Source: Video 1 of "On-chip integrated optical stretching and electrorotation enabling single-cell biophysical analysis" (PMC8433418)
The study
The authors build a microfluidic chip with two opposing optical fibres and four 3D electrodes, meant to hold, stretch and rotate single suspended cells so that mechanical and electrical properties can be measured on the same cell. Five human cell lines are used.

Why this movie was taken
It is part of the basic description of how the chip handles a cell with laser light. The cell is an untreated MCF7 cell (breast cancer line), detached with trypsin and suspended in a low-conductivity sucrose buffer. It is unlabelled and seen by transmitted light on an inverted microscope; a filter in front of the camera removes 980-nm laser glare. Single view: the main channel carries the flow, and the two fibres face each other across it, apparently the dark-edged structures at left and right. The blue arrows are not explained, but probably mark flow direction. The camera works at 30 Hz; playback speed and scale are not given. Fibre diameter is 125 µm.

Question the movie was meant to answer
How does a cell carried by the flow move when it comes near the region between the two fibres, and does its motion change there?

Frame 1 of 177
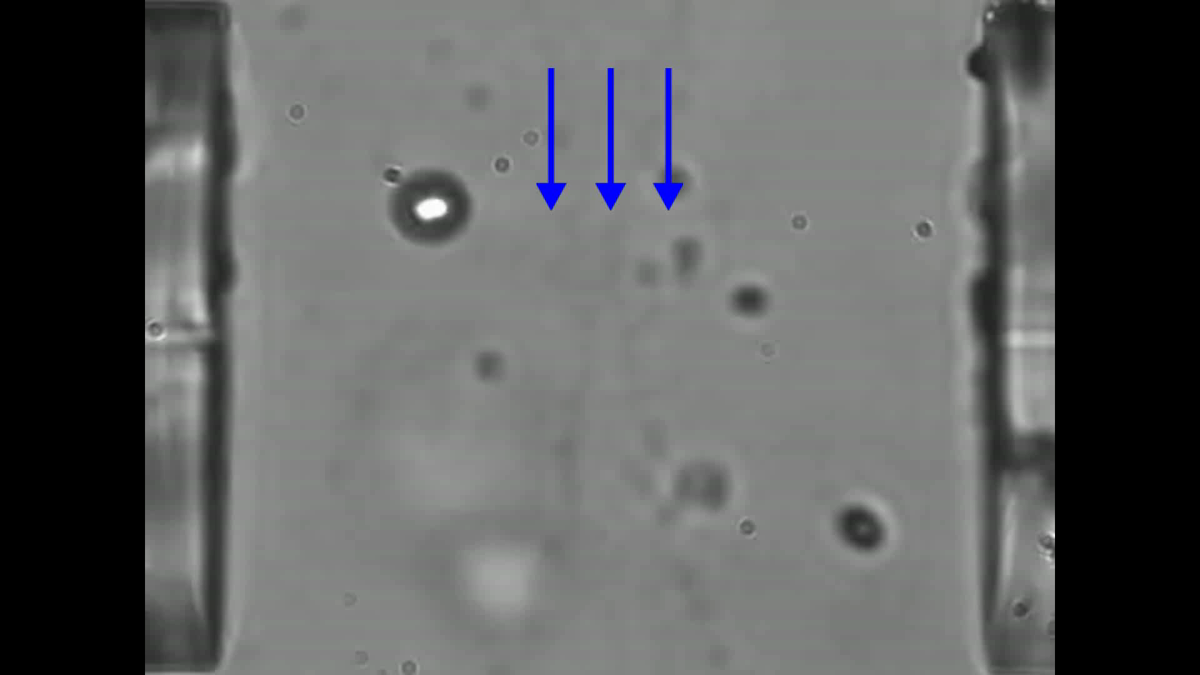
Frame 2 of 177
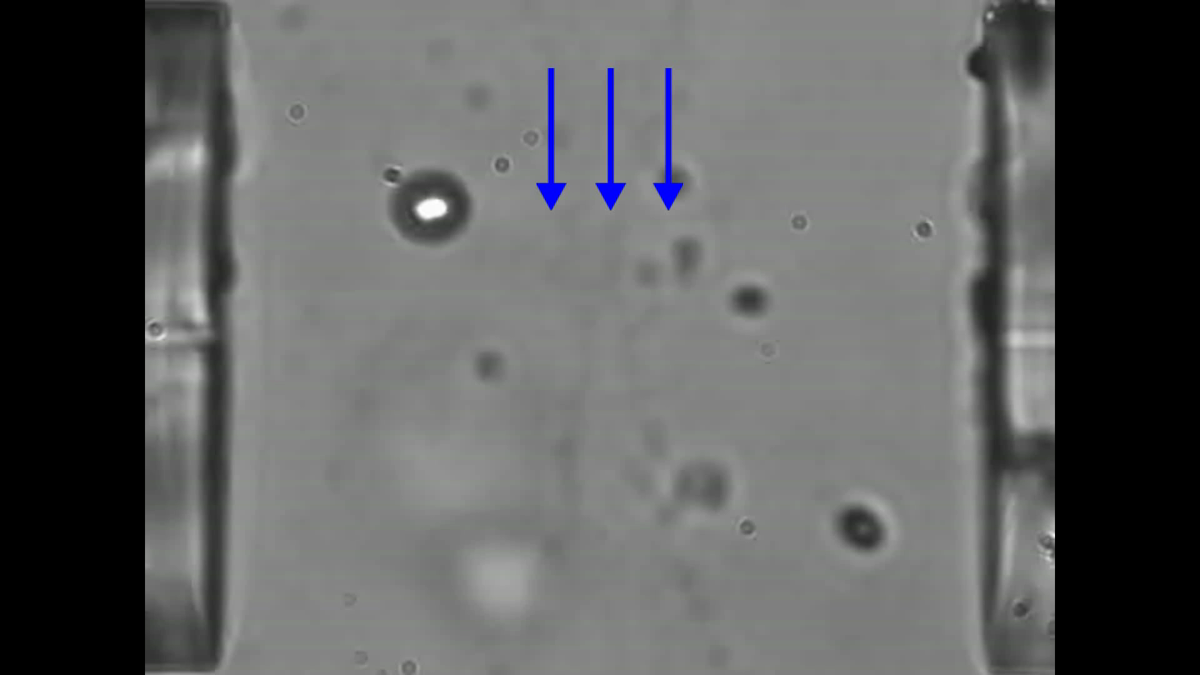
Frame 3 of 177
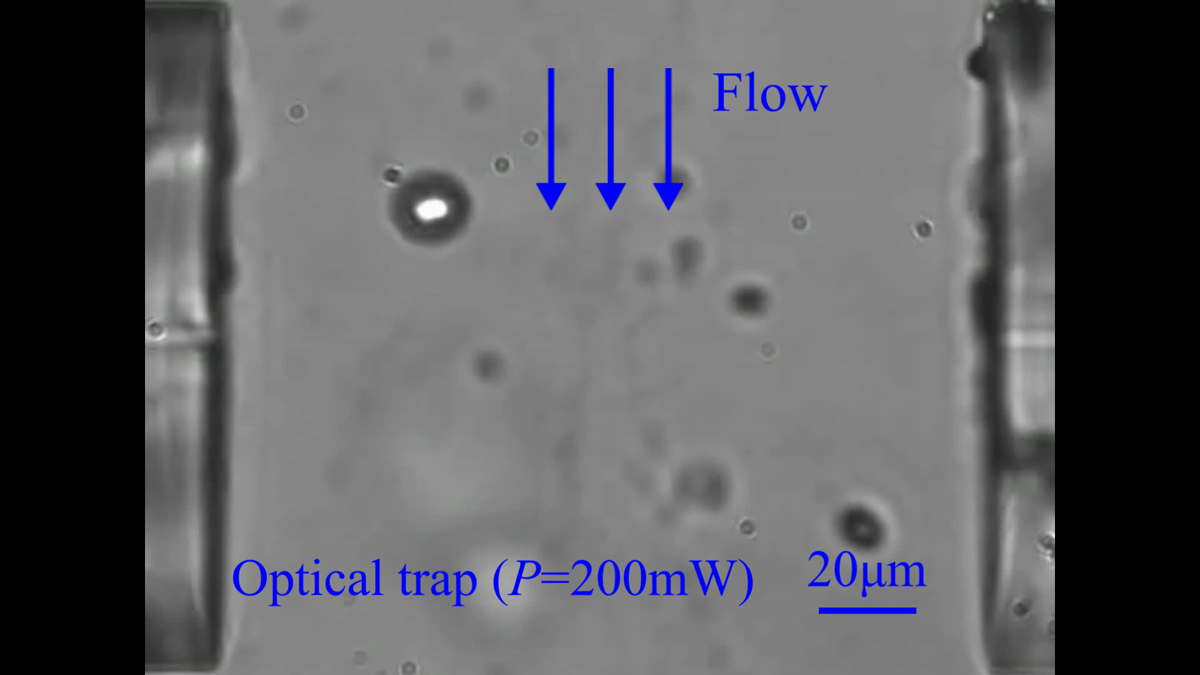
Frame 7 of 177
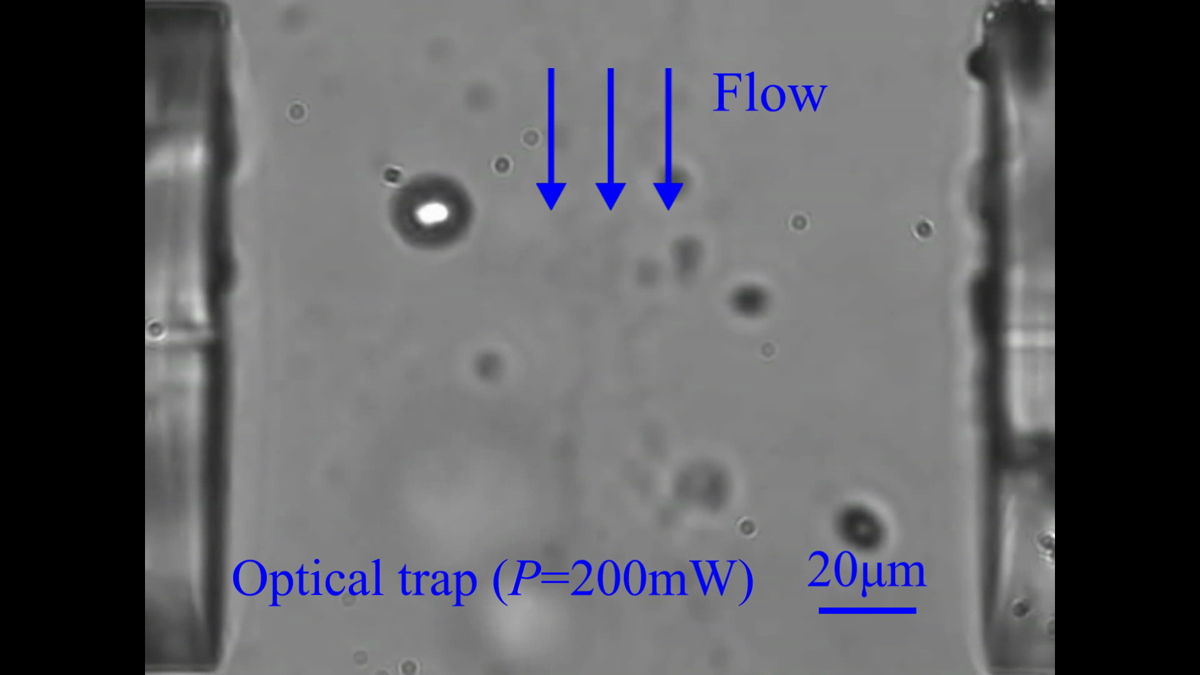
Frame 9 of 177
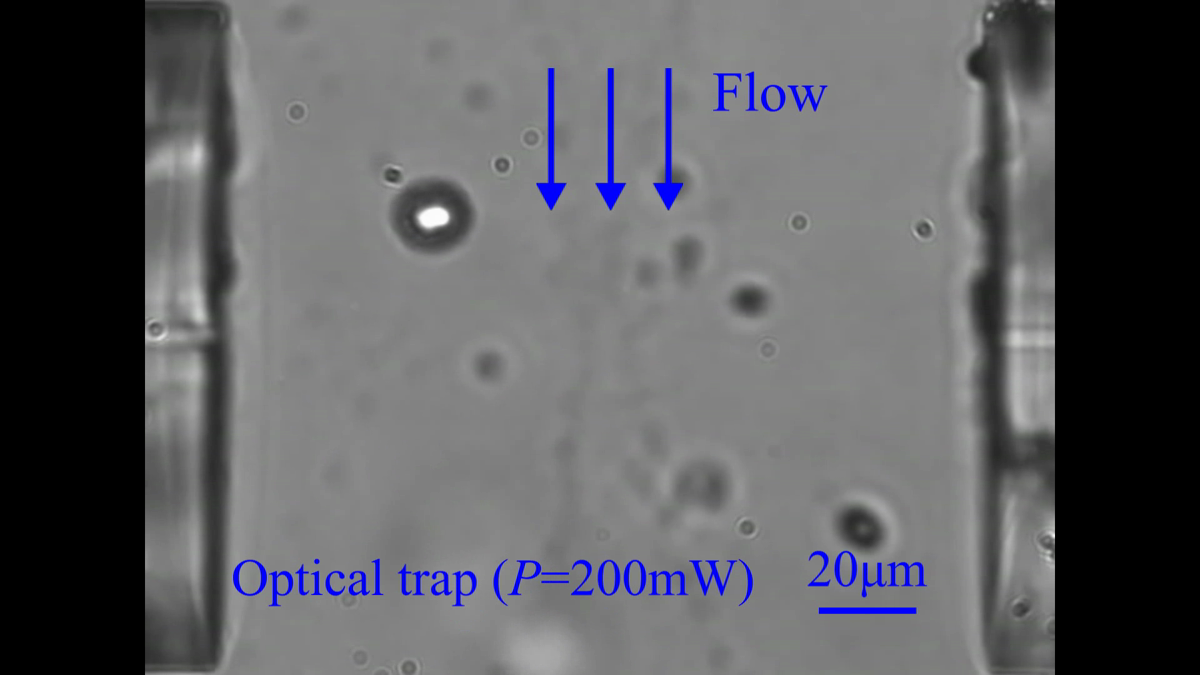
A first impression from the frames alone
All visible drift slants away from the nearer fibre, so cross-stream flow may drive part of the travel along the beam. The notes credit unequal scattering forces for the roughly 31 µm of travel along the fibre axis. By eye, the freely moving bodies also shift toward the farther fibre as they go downstream. The early defocused bodies (about 1-11), the later one (about 135-155) and the body over the nearer fibre (about 121-177) drift sideways by very roughly 0.3 or more of their downstream travel. The cell itself drifted by about 0.15 before capture. A dual-beam trap resists motion across its axis far more than along it. Slanting flow could therefore have its downstream part blocked while its sideways part pushes the cell along the beam. If the fluid at the cell's height moves at tens of µm/s or more, this part could match the observed 4-9 µm/s. It would also explain why the cell is still moving at midway without any power mismatch. Against this, the cell's own sideways drift paused around 42-53.

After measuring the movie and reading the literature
Flow slants both ways past a laser-held cell
Objects carried past a cell held between two laser fibres do not all slant the same way: six of nine drift toward the farther fibre and the three fastest toward the nearer one, and sideways flow has not been shown to cause the cell's slide along the beam.

A breast cancer cell drifts down a channel, is caught on the line joining two opposed fibres and slides along it. The first reader saw every moving body slant toward the farther fibre and proposed that sideways flow helps push the cell. The direct tests of that push (beads at beam height, stopped flow, swapped powers) cannot be run here, and the one indirect test came out against it.

The slant is real but not shared by all. Of nine bodies tracked, six go toward the farther fibre (+0.17 to +0.77) and three toward the nearer (-0.23 to -0.39), among them a large ring passing the cell around frames 47-57. Template matching of six agrees in sign. Direction follows speed (Spearman -0.95, n=9) and blur (-0.93), not position or time. The cell itself fits the pattern poorly. A distant body's slant therefore cannot be carried over to the cell's height.

The cell's approach is the closest probe of local flow, though at another height. It drifted sideways at about 0.3 px/frame, then paused and seemed to reverse briefly. Once caught it slid at up to 1.9 px/frame and still moved at 0.72 at midway. Flow at that level could supply a sixth of the peak speed and under half of the final speed.

The reader is right that something biases the trap. A balanced two-beam model misses the track by 7 px; one bias term brings this to 0.67 px, ending roughly 20 µm past midway. Flow and unequal power fit equally well, so this cell alone cannot choose.

Video 3 gives one MCF7 cell whose power drops fourfold. It jumps 2.3 µm image-down, as drag in a weaker trap would do (inferred), but -0.9 panel px along the beam. Flow alone predicts +10 to +20, a mixed cause +4 to +8, optics alone zero. This assumes the same flow, imbalance and orientation as the main movie, which is unknown. Some measurements go against a fixed optical imbalance: an insecure alignment puts that cell at 661 rather than 694-702, it was still creeping at 800 mW, and an A549 cell moved slightly the other way.

The paper plots this path in Fig. 2b, credits scattering force, draws perpendicular flow and skips misaligned-fibre motions; Fig. 3 plots only deformation. Balance at midway for equal powers is known (PMC8285473).

Conclusion: this one cell's trap is biased, most likely optically, with flow a possible minor share. The uniform-slant premise is wrong. What is left as new is small: in this movie, sideways drift reverses with speed.

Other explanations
1. Sideways flow alone drives the bias (about 8%). For: fits the main movie as well as a power mismatch; slow bodies move sideways at 6-8 px/frame. Against: the cell's own drift was only about 0.3 px/frame; flow-only predicts a +10 to +20 panel px shift in Video 3 and -0.9 was seen. A local flow of 6-8 px/frame would outrun the observed maximum of 1.9.
2. Mixed, with flow a sizeable share (about 27%). For: 0.3 px/frame of flow with a free power ratio fits to 0.67 px; the aligned Video 3 position (661) is close to the mixed prediction at 800 mW (668), though the alignment is insecure. Against: no +4 to +8 panel px shift at the power step, if flow was comparable.
3. Other bias, such as heating-driven flow or an axial force from misaligned beams (about 5%): untested.
4. Tilted camera or channel giving one common slant: excluded, since slopes have both signs.
5. Drift as an illusion of defocus under tilted light: unlikely; rings D and F both shrink yet move in opposite directions, and C drifts about 265 px. But blur and speed go together here, so some defocus effect cannot be fully removed.
6. Unbiased trap still relaxing to midway: excluded by 0.72 px/frame at midway and the bad symmetric fit, given equal fibre recess and the assumed mode size.

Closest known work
PMC8285473 (opened, passages; nearest): 3D-printed dual-fibre chip; states that with equal powers the trapped particle sits midway, where scattering forces balance. Same geometry and principle. Left as new: a tracked cell still moving at midway and tracers slanting both ways.
PMC8433418 (opened; source): same cell path and force account; no sideways flow discussed in what was read.
PMC7074902 (opened, passages): review of fibre tweezers; dual-fibre traps act through scattering force, and the balance of optical force and drag tunes the working distance of a graded-index fibre tweezer in flow. So drag shifting an optical equilibrium is known; here it would be a sideways component in a dual-fibre trap.
PMC8392838 (abstract only): floor grooves cause local side-to-centre secondary flows at low Reynolds number; a similar possible cause in a different device.
PMC5031986 (abstract only): counter-propagating waveguide trap in an integrated microfluidic chip; no sideways-flow test in the abstract.

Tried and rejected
- Single-exponential end point: ran from 681 to 706 px with start frame; used only to show it lies past midway.
- Video 3 to main alignment: template matching weak (0.42, 0.24); affine fit better (0.63, 0.87); but sharp and blurred dust give scales 3.21 and 2.17, so some dust is not on the chip. Positions are only suggestive.
- A549 panel as a second power step: +1.8 panel px along the beam almost at once, 0.04 px downstream. Without a sign of drag it is a poor test; probably shape change, not proved.
- Automatic tracking of a dot in the A549 panel locked onto different objects; dropped.
- Trapped cell's y against the core lines as a drag measure: lines too broad.
- x position or time as the cause of the slope pattern: no correlation.
- Six literature searches found no report of sideways flow moving a cell along a dual-fibre trap; they cover searchable titles and abstracts only.

